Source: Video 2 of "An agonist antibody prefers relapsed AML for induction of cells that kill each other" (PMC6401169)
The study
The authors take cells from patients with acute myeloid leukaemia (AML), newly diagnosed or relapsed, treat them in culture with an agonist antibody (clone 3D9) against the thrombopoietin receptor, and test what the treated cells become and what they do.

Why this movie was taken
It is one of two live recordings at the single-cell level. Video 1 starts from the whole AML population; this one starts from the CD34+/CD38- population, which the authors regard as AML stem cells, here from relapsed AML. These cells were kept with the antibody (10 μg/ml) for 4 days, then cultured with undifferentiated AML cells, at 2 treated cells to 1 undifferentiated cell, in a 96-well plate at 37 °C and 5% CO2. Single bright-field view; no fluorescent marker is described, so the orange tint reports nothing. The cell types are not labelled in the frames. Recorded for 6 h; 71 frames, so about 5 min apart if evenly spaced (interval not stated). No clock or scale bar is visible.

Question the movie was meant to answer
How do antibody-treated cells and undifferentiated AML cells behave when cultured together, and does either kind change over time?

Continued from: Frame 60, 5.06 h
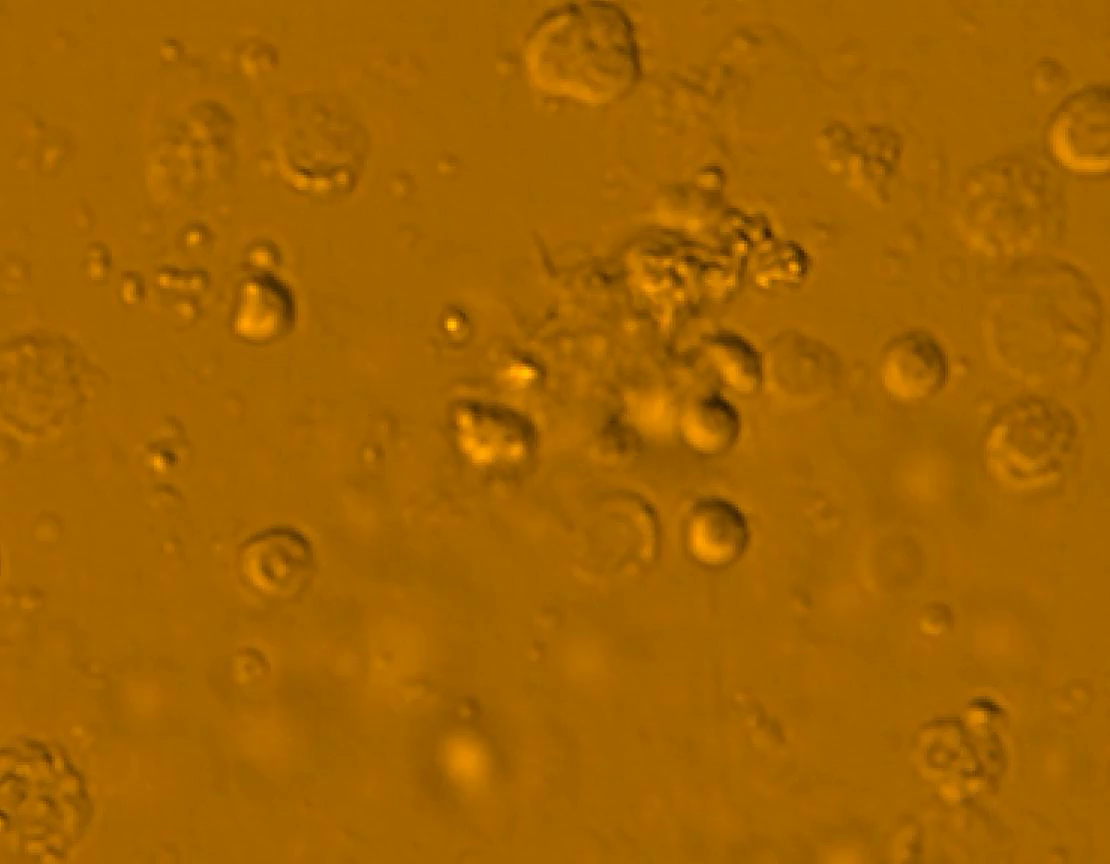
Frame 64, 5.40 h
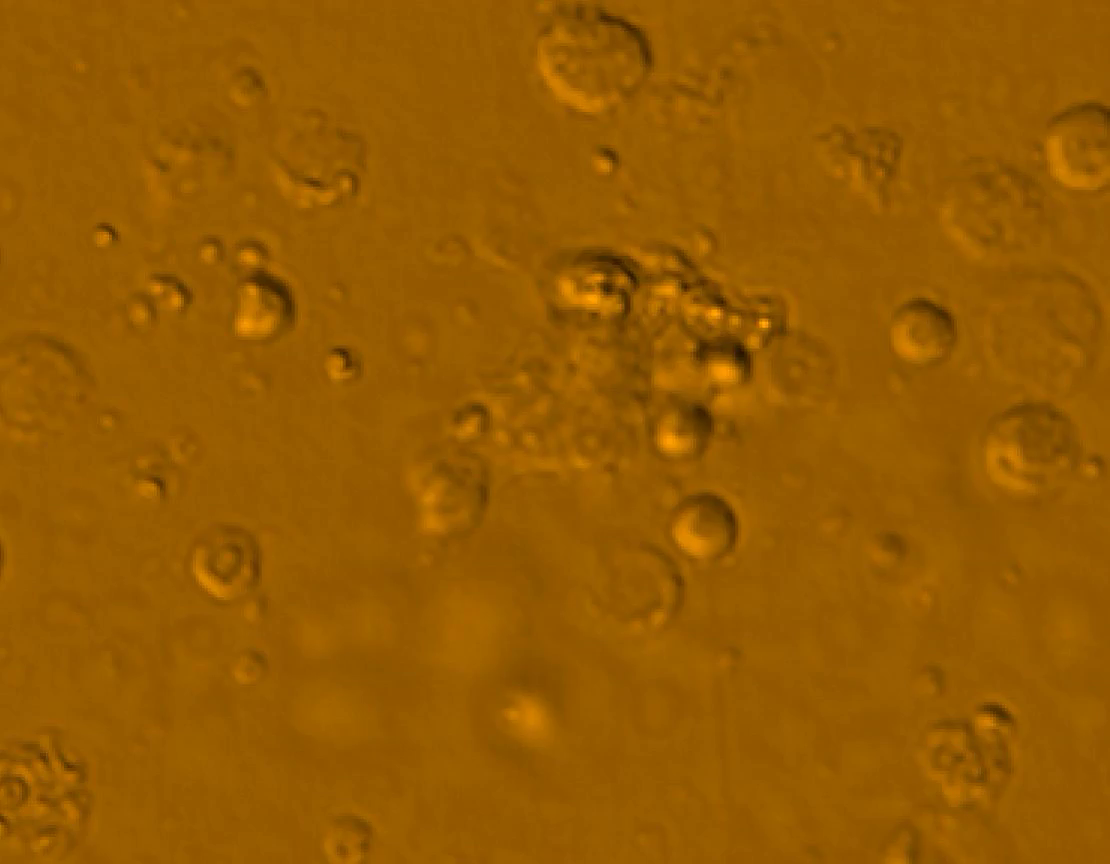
The merged mass of 5.06 h resolves into two active or fragmenting parts, which argues against fusion. By 5.14 h a folded clump and a knobbly arc separate. The arc bends down to touch the upper refractile body, then by 5.40 h lies as a beaded chain beside a compact, smooth-rimmed oval. The oval may be one cell's body under renewed cortical tension with the chain as a ruffling or blebbing edge. Equally, both may be pieces of the granular cell breaking up by apoptosis, because its crisp granular sphere has not reappeared.

The spread cell flattens into a broad, granular sheet with small vacuole-like rings. A second smooth body, blurred and so probably lying higher at first, becomes clear against the upper refractile body at 5.23 h; the two then look like a bar. The lower sphere stays intact, without visible digestion. At 5.31 h beaded threads reach from the sheet to the sphere released earlier, which remains sharp, so this contact has no immediate effect.

The wedge-shaped cell, linked to the sheet's margin by a small body at 5.31 h, turns pale and soft-edged within about 5 min while nearby cells stay sharp. After hours of blebbed or knobbly shapes, loss of membrane integrity would explain this, as would flattening; killing by contact is unproven.

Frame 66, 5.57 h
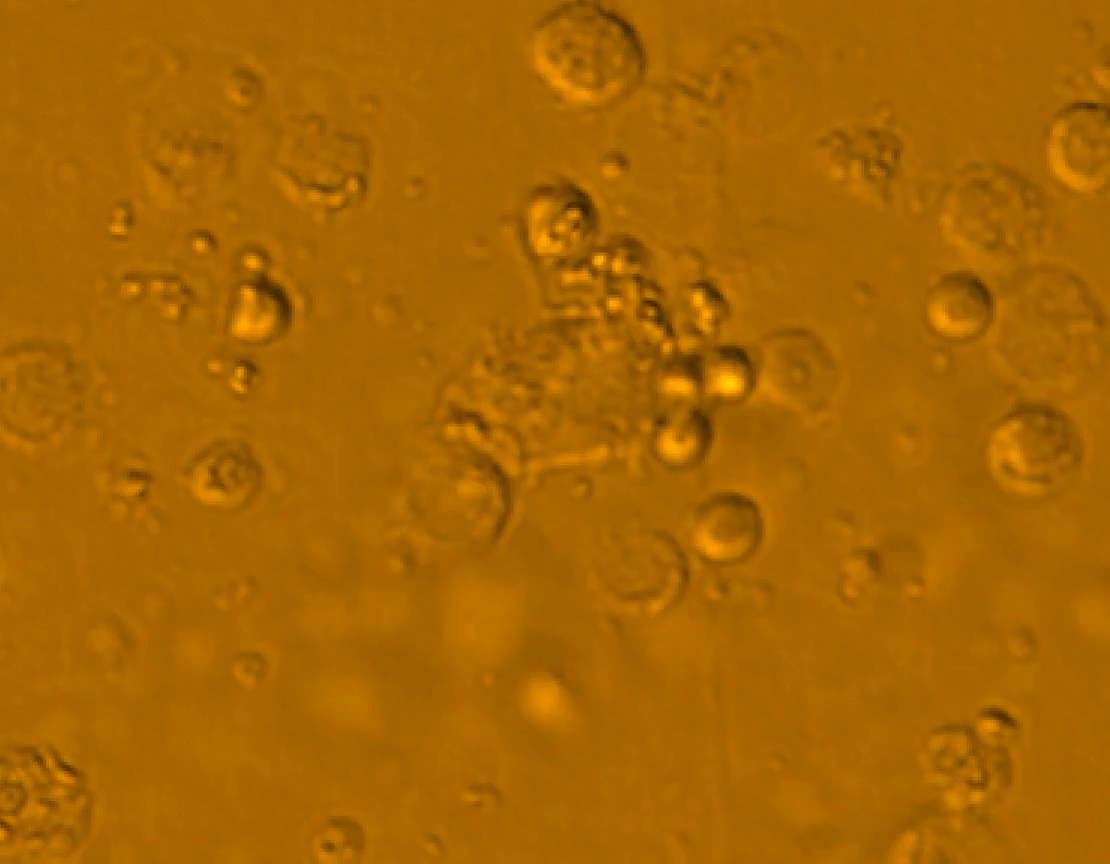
The wedge-shaped cell is probably dying by swelling. Over about 10 min its soft, uneven body becomes a smooth, pale disc with a crisp margin, roughly 1.4 times as wide, as expected when the membrane loses volume control and the cytoplasm dilutes; simple flattening would look similar. The spread cell's ragged edge now lies in folds against it. Contact killing is therefore possible, but the cell resembles other pale discs that lie away from this group.

The compact oval first knots together with the beaded chain, then rounds into a sphere with dark inclusions, tethered to the sheet by a narrow, knobbly region. Meanwhile one end of the chain becomes a separate clump. Cortical contraction with blebbing fits, but a sphere, beads and a detached clump are also what an apoptotic cell leaves, so the granular cell is probably fragmenting.

The two upper refractile bodies stand side by side as touching spheres. All three spheres remain outside or beside the sheet, undigested. The spread cell stays flat, holding a taut edge strand that suggests intact adhesions.

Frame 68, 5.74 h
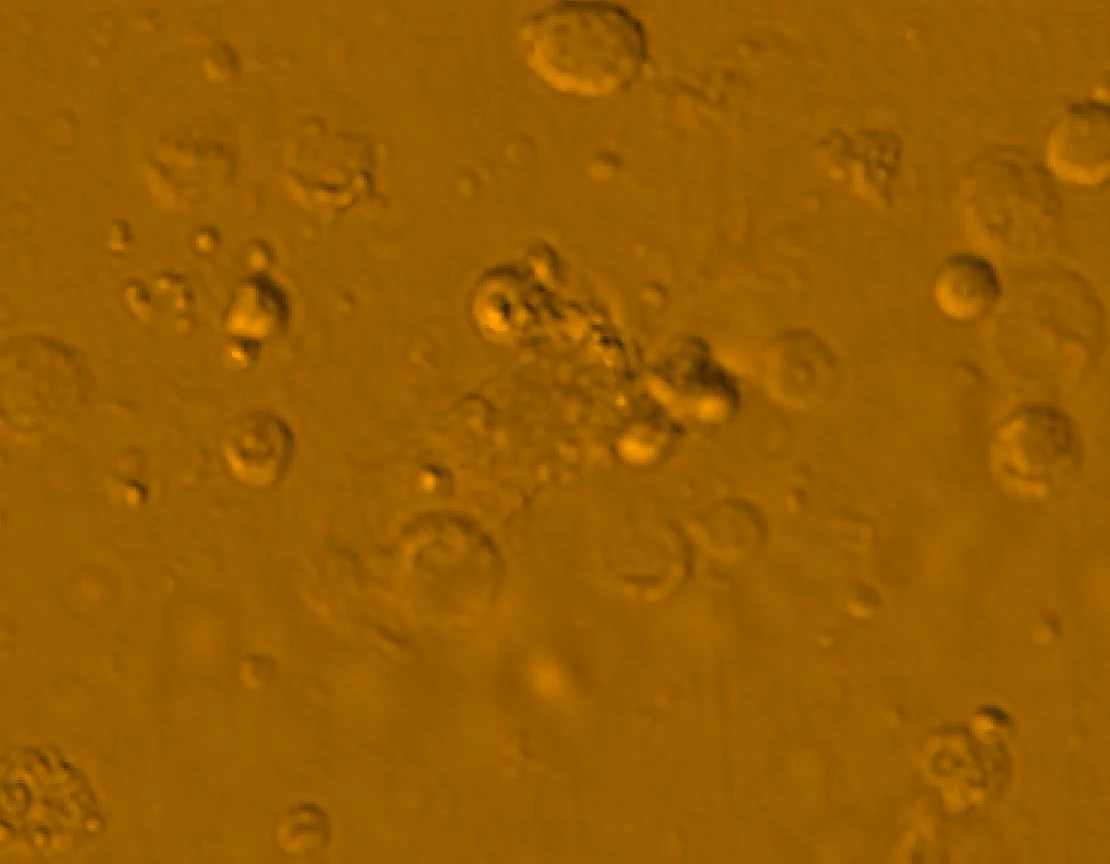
The smooth sphere probably released from the spread cell at 4.20 h now seems to lose membrane integrity. It is still crisp and refractile at 5.66 h, then by 5.74 h its contrast has fallen by about half and a pale disc of about the same size remains, while a comparable round cell farther away stays sharp. Leakage of dense cytoplasm would explain such an abrupt change without obvious swelling; a local shift in height could mimic it. It touches another pale disc but not the spread cell, so direct killing at this moment is unlikely. Delayed injury from having been held is possible, as is the late lysis expected of an apoptotic body.

The wedge-derived disc becomes folded, then smooth again as it separates from the spread cell. The folds are strongest where the spread cell's edge lies against it, so passive deformation explains them at least as well as an active cortex.

The spread cell loses its taut edge strand, leaving a faint beaded line, consistent with released tension or adhesion. The oval cell is drawn closer to the sheet, bearing a bleb-like body, while the separate clump packs against the upper spheres. Gathering continues, but uptake remains unproven.

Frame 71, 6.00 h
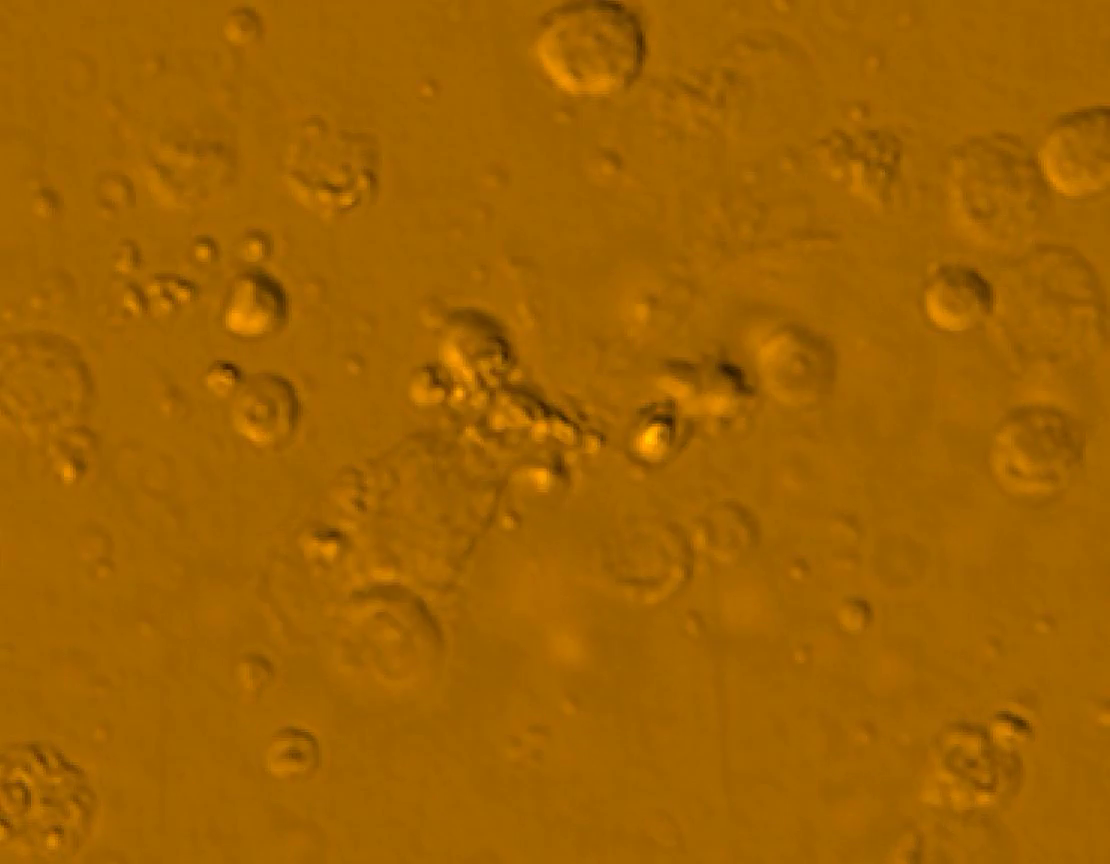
The spread cell is crawling away from its refractile cargo, so the complex pulls apart and the gathering I described at 5.74 h reverses. Its thin sheet advances against the wedge-derived pale disc, which folds at contact, shifts the same way and is a smooth disc again by 6.00 h. The other pale discs stay put, so drift does not explain this; pushing or adhesion would. A straight margin re-forms by 5.83 h and lengthens, suggesting restored tension between adhesions.

The oval cell contracts, then bears lobes, while the beaded chain stays joined to the refractile bodies until 5.91 h. By 6.00 h a gap opens: several bodies are left behind and one remains at the sheet's edge. Release of bound material fits better than secure uptake, although internalised fragments cannot be excluded. The granular cell, which used to regain a crisp sphere or compact granular body between spreading phases, has not done so for an hour, so it has probably died by blebbing and fragmentation.

Over 6 h the spread cell stays adherent and mobile and repeatedly binds neighbours, as a dendritic- or macrophage-like cell would, while several cells touching it, and others far from it, follow a course of blebbing, rounding and fading. Neither engulfment nor contact killing is proven, and unlabelled cells cannot be assigned to the treated or undifferentiated population.

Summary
AML blasts normally stay round, loosely attached and immature. Here, one cell was already adherent and spread at 0 h, with actin-rich spikes typical of dendritic cells or macrophages. Over 6 h it flattened, ruffled and contracted, often within 5 min, and it bore long branched processes by 1.2–1.4 h. Its granular neighbour alternated between a crisp sphere, as at 3.26 h, and ragged veils, so it was probably a second active cell, until it turned knobbly at 4.97 h and probably fragmented.

The smooth neighbour became lobed at 0.69 h and three refractile spheres by 2.1 h, probably by apoptosis. One body stayed wedged in the complex and was probably released whole at 4.20 h; the released sphere abruptly turned pale by 5.74 h. From 5.74 to 6.0 h the spread cell crawled away, leaving other bodies behind. Elsewhere, cells blebbed, fragmented or turned into pale discs without touching this group, so some death was independent of visible contact. Neither uptake nor digestion was shown.

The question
The movie answers this partly. A spread cell and its granular partner ruffle and bind neighbours repeatedly, while most others stay round, bleb or turn pale. Cells touching the spread cell often ended badly: the smooth neighbour (0.69–2.14 h), the wedge-shaped cell (pale by 5.40–5.57 h) and probably the granular cell (from 4.97 h). But untouched cells did too (by 1.03 h; 1.9 h; 5.06 h), and one pale disc lay beside the group for 6 h unchanged.

Shapes clearly change over time, but lasting differentiation is not shown, because the spread cell was already spread at the start. Without labels, neither kind can be identified. With one field and no control culture, contact killing, engulfment and any antibody effect remain unproven.

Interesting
First, refractile bodies stayed beside or over the active cells for hours and were then let go (4.20 and 6.00 h). This could mean tethering without efficient engulfment. I am moderately sure of release, less sure that nothing was swallowed. Labelling target cells with pHrodo plus a membrane dye, imaged confocally, would test uptake.

Second, blebs that merged into smooth lobes did not mean recovery. Two untouched cells went from blebs to a few smooth lobes and then to faint remnants (0.17–1.03 h; 0.0–5.06 h), and a cell in the companion Video 1 did the same. Apoptosis ending in secondary necrosis fits. I am fairly sure of the sequence, less of the mechanism. Annexin V, a caspase reporter and a membrane-impermeant DNA dye would order the steps.

Third, the sphere released at 4.20 h went pale only about 1.5 h later, away from the spread cell's body. Delayed injury from contact, or ordinary late lysis of an apoptotic body, could explain it. My confidence is low. Comparing survival times of contacted and never-contacted cells, with labelled populations and an untreated control, would separate these.

